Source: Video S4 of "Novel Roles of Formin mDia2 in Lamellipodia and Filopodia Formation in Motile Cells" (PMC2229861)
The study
The authors deplete mDia2, an actin nucleator that binds the growing (barbed) ends of filaments, or express a constitutively active mutant (ΔGBD-mDia2, lacking the GTPase-binding domain and part of the inhibitory domain). They examine lamellipodia and filopodia by live light microscopy and electron microscopy.

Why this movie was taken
It is part of the description of filopodia in cells expressing the active mutant. A live B16F1 mouse melanoma cell co-expresses GFP-actin and mRFP1-ΔGBD-mDia2. Only GFP-actin is shown, in white; the mRFP1 channel is not shown. Single panel showing part of the cell edge; the paper calls the thin protrusions filopodia. According to the caption, an arrow added by the authors marks one actin speckle. The printed clock runs from 00:00 to 05:00, taken as min:s; 61 frames, so about 5 s apart if evenly spaced. No scale bar is visible in the first or last frame, and no scale is stated for the movie.

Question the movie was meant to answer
How is actin distributed along these filopodia, and how do the actin signal and the filopodial tips behave over time?

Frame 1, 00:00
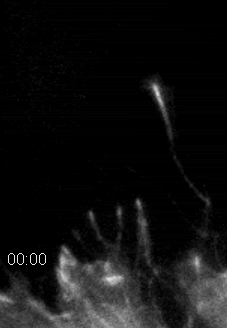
This mouse melanoma cell is extending filopodia, finger-like protrusions whose plasma membrane wraps around actin filaments with barbed ends mostly facing the tip. In filopodia generally, monomers add at the tip, while retrograde flow and disassembly draw filaments back toward the cell body; the balance decides whether the protrusion lengthens or shortens. mDia2 normally stays autoinhibited until a Rho-family GTPase binds it. ΔGBD-mDia2 escapes that control, and active formins of this type sit on barbed ends, where they speed elongation and keep capping proteins off. Its channel is not shown, so the formin's position cannot be read here.

The cell already carries several filopodia of unequal length, and their actin is unevenly distributed. The longest holds a dense actin segment in its distal part, thinning rearward into a faint, bent shaft; shorter neighbours are also brightest near their tips. That suggests more filaments distally, probably because the formin drives assembly there. A weak, wider halo also surrounds the longest one's tip, probably a membrane swelling that holds cytoplasmic GFP-actin or loose filaments, so club-like shape may add to the signal. Behind them, the cell body contains a meshwork with denser actin patches and bundles. One frame cannot show growth or flow: tip displacement and the movement of actin speckles along the shafts will have to separate assembly from rearward transport.

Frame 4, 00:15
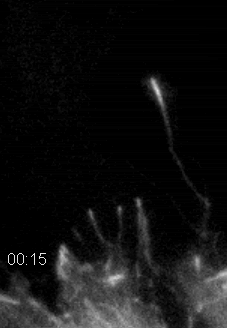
The longest filopodium probably lengthens slightly. Its tip creeps outward over 15 s while the bend near its base stays almost in place, so the shaft is not simply being pushed out from the cell body. The most likely cause is barbed-end assembly at the tip outpacing any retrograde flow, which active formin would favour. Because the shaft also changes its bend midway along, some of the advance could instead come from straightening or swaying. The dense actin stays in the distal part as the tip moves, which supports a lasting tip-associated enrichment.

The shorter filopodia move their tips much less, by an outward creep barely above what can be resolved in 15 s, and keep their distal actin. They may be assembling only slightly faster than flow removes filaments, or nearly paused; without a speckle that can be followed, the two look alike.

The cell body remodels more. The dense actin along one lateral projection shortens from its rear end, while a sharper actin band emerges in the region behind the longest filopodium, through local assembly, bundling or folding of the edge.

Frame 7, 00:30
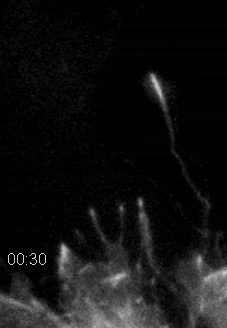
The longest filopodium keeps elongating, and the new length appears between its tip and the kink midway along the shaft. The tip advances steadily while the kink and the basal bend barely move outward. The kink even sharpens slightly, so straightening of the shaft, which I left open earlier, now explains the advance poorly. Tip assembly outpacing retrograde flow remains the best reading. The dense actin segment travels with the tip, as expected if filaments are continually added there and thinned or lost further back, probably with the active formin sustaining elongation.

The shorter filopodia keep their bright tips and creep outward slowly: since 00:00 the left and middle ones have gained about a quarter of what the longest has. Slow net assembly at their tips is likely, but no actin speckle can be tracked down their shafts, so how much assembly is lost to retrograde flow is unknown.

At their roots, a short actin bundle fades into the surrounding meshwork, and the dense band just behind narrows. Local disassembly or unbundling is likely, although movement out of focus could contribute. Losing this bundle does not visibly shorten the filopodia ahead of it.

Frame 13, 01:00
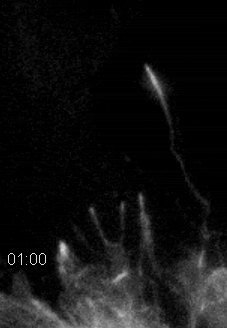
The longest filopodium is still elongating at its tip, while its basal bend stays put and the kink barely shifts. Its dense actin segment grows forward: the leading end advances clearly, but the rear margin moves much less. The leading end now pokes out of the halo that surrounded the tip at the start, so the bundle is outgrowing that swelling instead of carrying it along. This refines my earlier remark that the segment travels with the tip. New actin is probably being added ahead of older filaments that flow back little, though a fading gradient is a poor landmark for measuring flow.

The neighbour nearest the longest filopodium and the middle short one lengthen more clearly, and the left one only creeps. Their assembly currently exceeds retrograde flow by different amounts, suggesting that local conditions set the balance, perhaps formin number, monomer supply or membrane resistance.

Behind them, the short actin bundle persists but shortens mainly from one end, and dense actin in the lateral projection becomes more concentrated at its tip. The sharp band behind the longest filopodium gives way to a rounded, more diffuse edge, through filament turnover or unfolding, without stopping that filopodium's growth.

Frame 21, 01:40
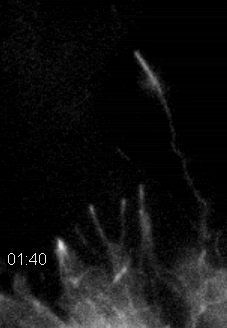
The longest filopodium speeds up: its tip advances about half again as fast as in the first 30 s, and its dense bundle now projects clearly beyond the diffuse swelling that capped it at the start. The swelling lags far behind and shifts little. It is probably a local widening of membrane holding cytoplasmic GFP-actin or loose filaments, left behind as the bundle grew through it. The narrow tip ahead of it remains bright, which favours barbed-end assembly there. The shaft gains a small extra kink behind, perhaps from buckling or slack, but this would not advance the tip.

The neighbour nearest the longest filopodium extends a thin tip at roughly half that rate, while its broader actin-rich base stays behind and a small focus becomes visible where the two meet. The other two lengthen slowly, at about a sixth of the longest one's rate. Still no speckle reports flow.

The short bundle at their roots pivots steadily while keeping most of its length, as if the surrounding meshwork is being pulled or sheared, probably by flow or myosin. A small actin focus condenses at the base of the lateral projection, through local assembly or filament convergence.

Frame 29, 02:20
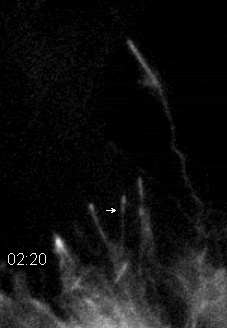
The middle short filopodium finally provides a landmark: the actin speckle marked by the authors separates from the bright tip. During the 15 s it is marked, the speckle stays nearly in place, perhaps even edging outward, and does not slide toward the cell body. The tip ahead of it advances slightly. This favours slow net assembly at the tip over vigorous treadmilling balanced by fast retrograde flow, though the interval is short.

The neighbour nearest the longest filopodium agrees. The focus at the foot of its thin extension brightens and edges outward by only about a pixel or two while the tip grows on several times further. The longest filopodium keeps elongating fastest, its dense bundle lengthening ahead of the nearly stationary swelling. Its shaft near the base fades, probably through filament loss, bleaching or movement out of focus. The left short filopodium creeps outward more slowly than the middle one.

In the cell body, the short bundle dims and turns slightly further, while the focus at the base of the lateral projection stretches into a short bar, probably by filament alignment or bundling.

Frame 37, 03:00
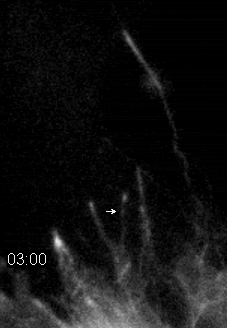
The marked speckle now shows how slow rearward transport is here. The actin in the middle short filopodium stays almost in place over 40 s, drifting back only slightly toward the end as it fades, while the tip condenses into a compact spot just ahead. Net assembly at the tip with little retrograde flow remains the best reading. The fading probably reflects filament loss, or bleaching.

The neighbour nearest the longest filopodium speeds up and now extends about as fast as the longest one, which has slowed. Its proximal focus edges outward about a quarter as far as the tip, so most new length forms ahead of it and nothing slides back, while its broad base thins into a narrower shaft. The left short filopodium keeps creeping outward at its earlier slow rate.

The longest filopodium keeps growing although its basal shaft is now almost invisible, so tip assembly does not need a dense proximal bundle. The swelling stays put but becomes more diffuse.

The lateral projection pushes a faint tip past its dense actin. The short bar at its base dissolves within about 15 s, and the root bundle dims, probably through disassembly or unbundling.

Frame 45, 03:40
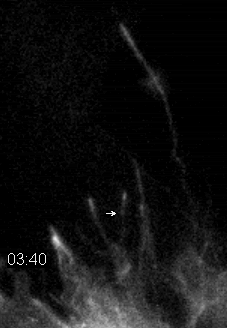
The middle short filopodium now shows slow rearward transport. Its tip edges outward while the faint actin speckle marked by the authors drifts slightly toward the cell body, mostly after 03:20. The gap between them therefore widens from both ends: the tip must be adding more filament than its small advance shows, with part of it lost to flow. This qualifies my earlier "little flow" reading, though the dim speckle limits precision.

The left short filopodium speeds up, advancing more than twice as far as in the previous 40 s and well ahead of the middle one. The neighbour nearest the longest filopodium extends at least as fast as the longest one, and its proximal focus inches outward, opposite to the middle filopodium's speckle. Actin movement along the shafts is therefore not uniform, and growth in the neighbour goes almost entirely into protrusion.

The longest filopodium also advances, but more slowly, and its lower kink slides toward the cell body while the swelling barely moves. The kink may ride on retracting filaments, or be a buckle travelling along the slender shaft.

The lateral projection extends its tip, and a distinct strand forms behind its dense actin, probably by bundling. The root bundle shortens and turns more diffuse, consistent with continued unbundling.

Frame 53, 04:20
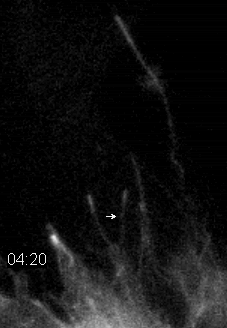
The middle short filopodium keeps treadmilling slowly. Its tip stalls until about 04:05 and then advances slightly, and its distal actin stretches into a longer streak, while the speckle moves toward the cell body by a similar or slightly larger distance. Rearward transport therefore takes at least half of what the tip assembles. The authors' arrow stops following after 04:10; the speckle is now barely distinguishable from the shaft, so this rate is approximate.

The neighbour nearest the longest filopodium slows to well under half the longest one's rate, yet its proximal focus does not slide back. Faster flow therefore does not explain the slowdown; reduced assembly at the tip probably does. The longest filopodium keeps extending ahead of its nearly stationary swelling, and the small kink in its proximal shaft again shifts slightly rearward. The left filopodium still advances, a little more slowly than in the previous interval.

The lateral projection condenses its actin into a compact focus behind a fainter advancing tip, with the trailing strand persisting. The root bundle briefly draws out into a rod, then dims into the meshwork, probably by shear followed by unbundling or disassembly.

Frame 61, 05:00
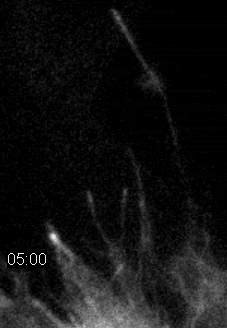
The middle short filopodium slows to a pause: its tip edges outward until about 04:30 and then holds, while the authors' arrow stays fixed on the faint speckle until 04:45, after which neither is marked or traceable. Slow assembly and slow flow both seem to have dropped, so the treadmilling was probably intermittent, although the speckle is too dim to exclude a little further drift. The tip still keeps its actin, which argues against the bundle falling apart.

The longest filopodium advances ahead of its nearly stationary swelling until about 04:40, then almost stops. Its neighbour recovers and now outpaces it while its proximal focus shifts slightly outward, so the earlier slowdown was temporary. The left filopodium creeps outward; the lateral projection is nearly still. The longest filopodium's proximal kink appears to straighten as that shaft fades, which fits a relaxing buckle better than a mark carried on flowing filaments, though the fading limits this.

The root bundle persists as a short rod, little more than half as distinct from the meshwork as at the start. Its partial loss has lasted, and its brief dimming and sharpening may be bundling or focus shifts.

Over five minutes, actin stays concentrated distally, and growth at the tips mostly exceeds the little flow that can be tracked, as expected if active formin sustains barbed-end elongation. With the formin channel absent and no control cell shown, that link remains inferred.

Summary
In filopodia generally, actin adds at tip barbed ends while retrograde flow and disassembly remove filaments rearward; the balance sets length. Active mDia2 probably favours tip assembly here. Between 00:00 and 05:00 the four filopodia that could be followed all advanced their tips, but unequally: the longest most, its nearest neighbour somewhat over half as much, and the two shorter ones a little over a fifth as much. The longest grew fastest around 01:00 to 01:40, then more slowly, and almost stopped after 04:40. Its dense bundle grew out of a swelling that surrounded the tip at 00:00 and then stayed nearly in place, while its basal shaft faded. The neighbour extended a thin tip ahead of an actin focus, visible from about 01:40, that itself crept slowly outward. The left short filopodium sped up after about 03:00. In the middle one, the marked speckle barely moved before 03:20, then drifted slightly rearward as the tip edged outward; both slowed to a pause after about 04:30. Behind them, the root bundle pivoted, shortened and lost much of its contrast, while the lateral projection advanced until about 04:20 and condensed its actin into a bright focus.

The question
The movie answers partly. The actin distribution is clear: every followed filopodium carries actin strongly in its distal part, with a thinner or fading shaft behind, although the neighbour also keeps a broad actin-rich base (00:00, 02:20, 05:00). Tip behaviour is also clear: tips advance at changing rates or pause, and none shows lasting retraction. Rearward movement is weaker evidence. It rests mainly on one dim speckle, nearly still at 02:20 and slightly closer to the cell body by 03:40 and 04:20, when rearward drift took at least half of that tip's assembly. The neighbour's focus moved the other way, so flow appears slow and not uniform. The movie cannot show that mDia2 causes this, because its channel and a control cell are absent; a companion movie of the same study (Video S3) does show the active mutant as bright spots at filopodial tips.

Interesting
First, the longest filopodium's swelling surrounds its tip at the start and stays there when the bundle grows on at an angle. It may be a former tip, left as an adhesion or membrane widening. I am confident of the position and unsure of the cause. In cells expressing myosin X, filopodia extend again in a new direction from an adhesion at the former tip (PMC5651867). Membrane and adhesion markers, with interference reflection imaging, would test it.

Second, this tip keeps growing while its basal shaft loses actin signal. The distal bundle may be partly independent of the root, perhaps anchored to the substrate. Bleaching and defocus make me cautious; z-stacks, a membrane marker and correlative electron microscopy, or laser cutting of the shaft, would help.

Third, neighbouring filopodia grow at different and changing rates. Formin number per tip, monomer supply or membrane load could differ. The rate differences are clear, their cause is a guess. Quantifying mRFP1-ΔGBD-mDia2 at each tip against its growth rate, with photobleached marks to measure flow, would separate assembly from transport.

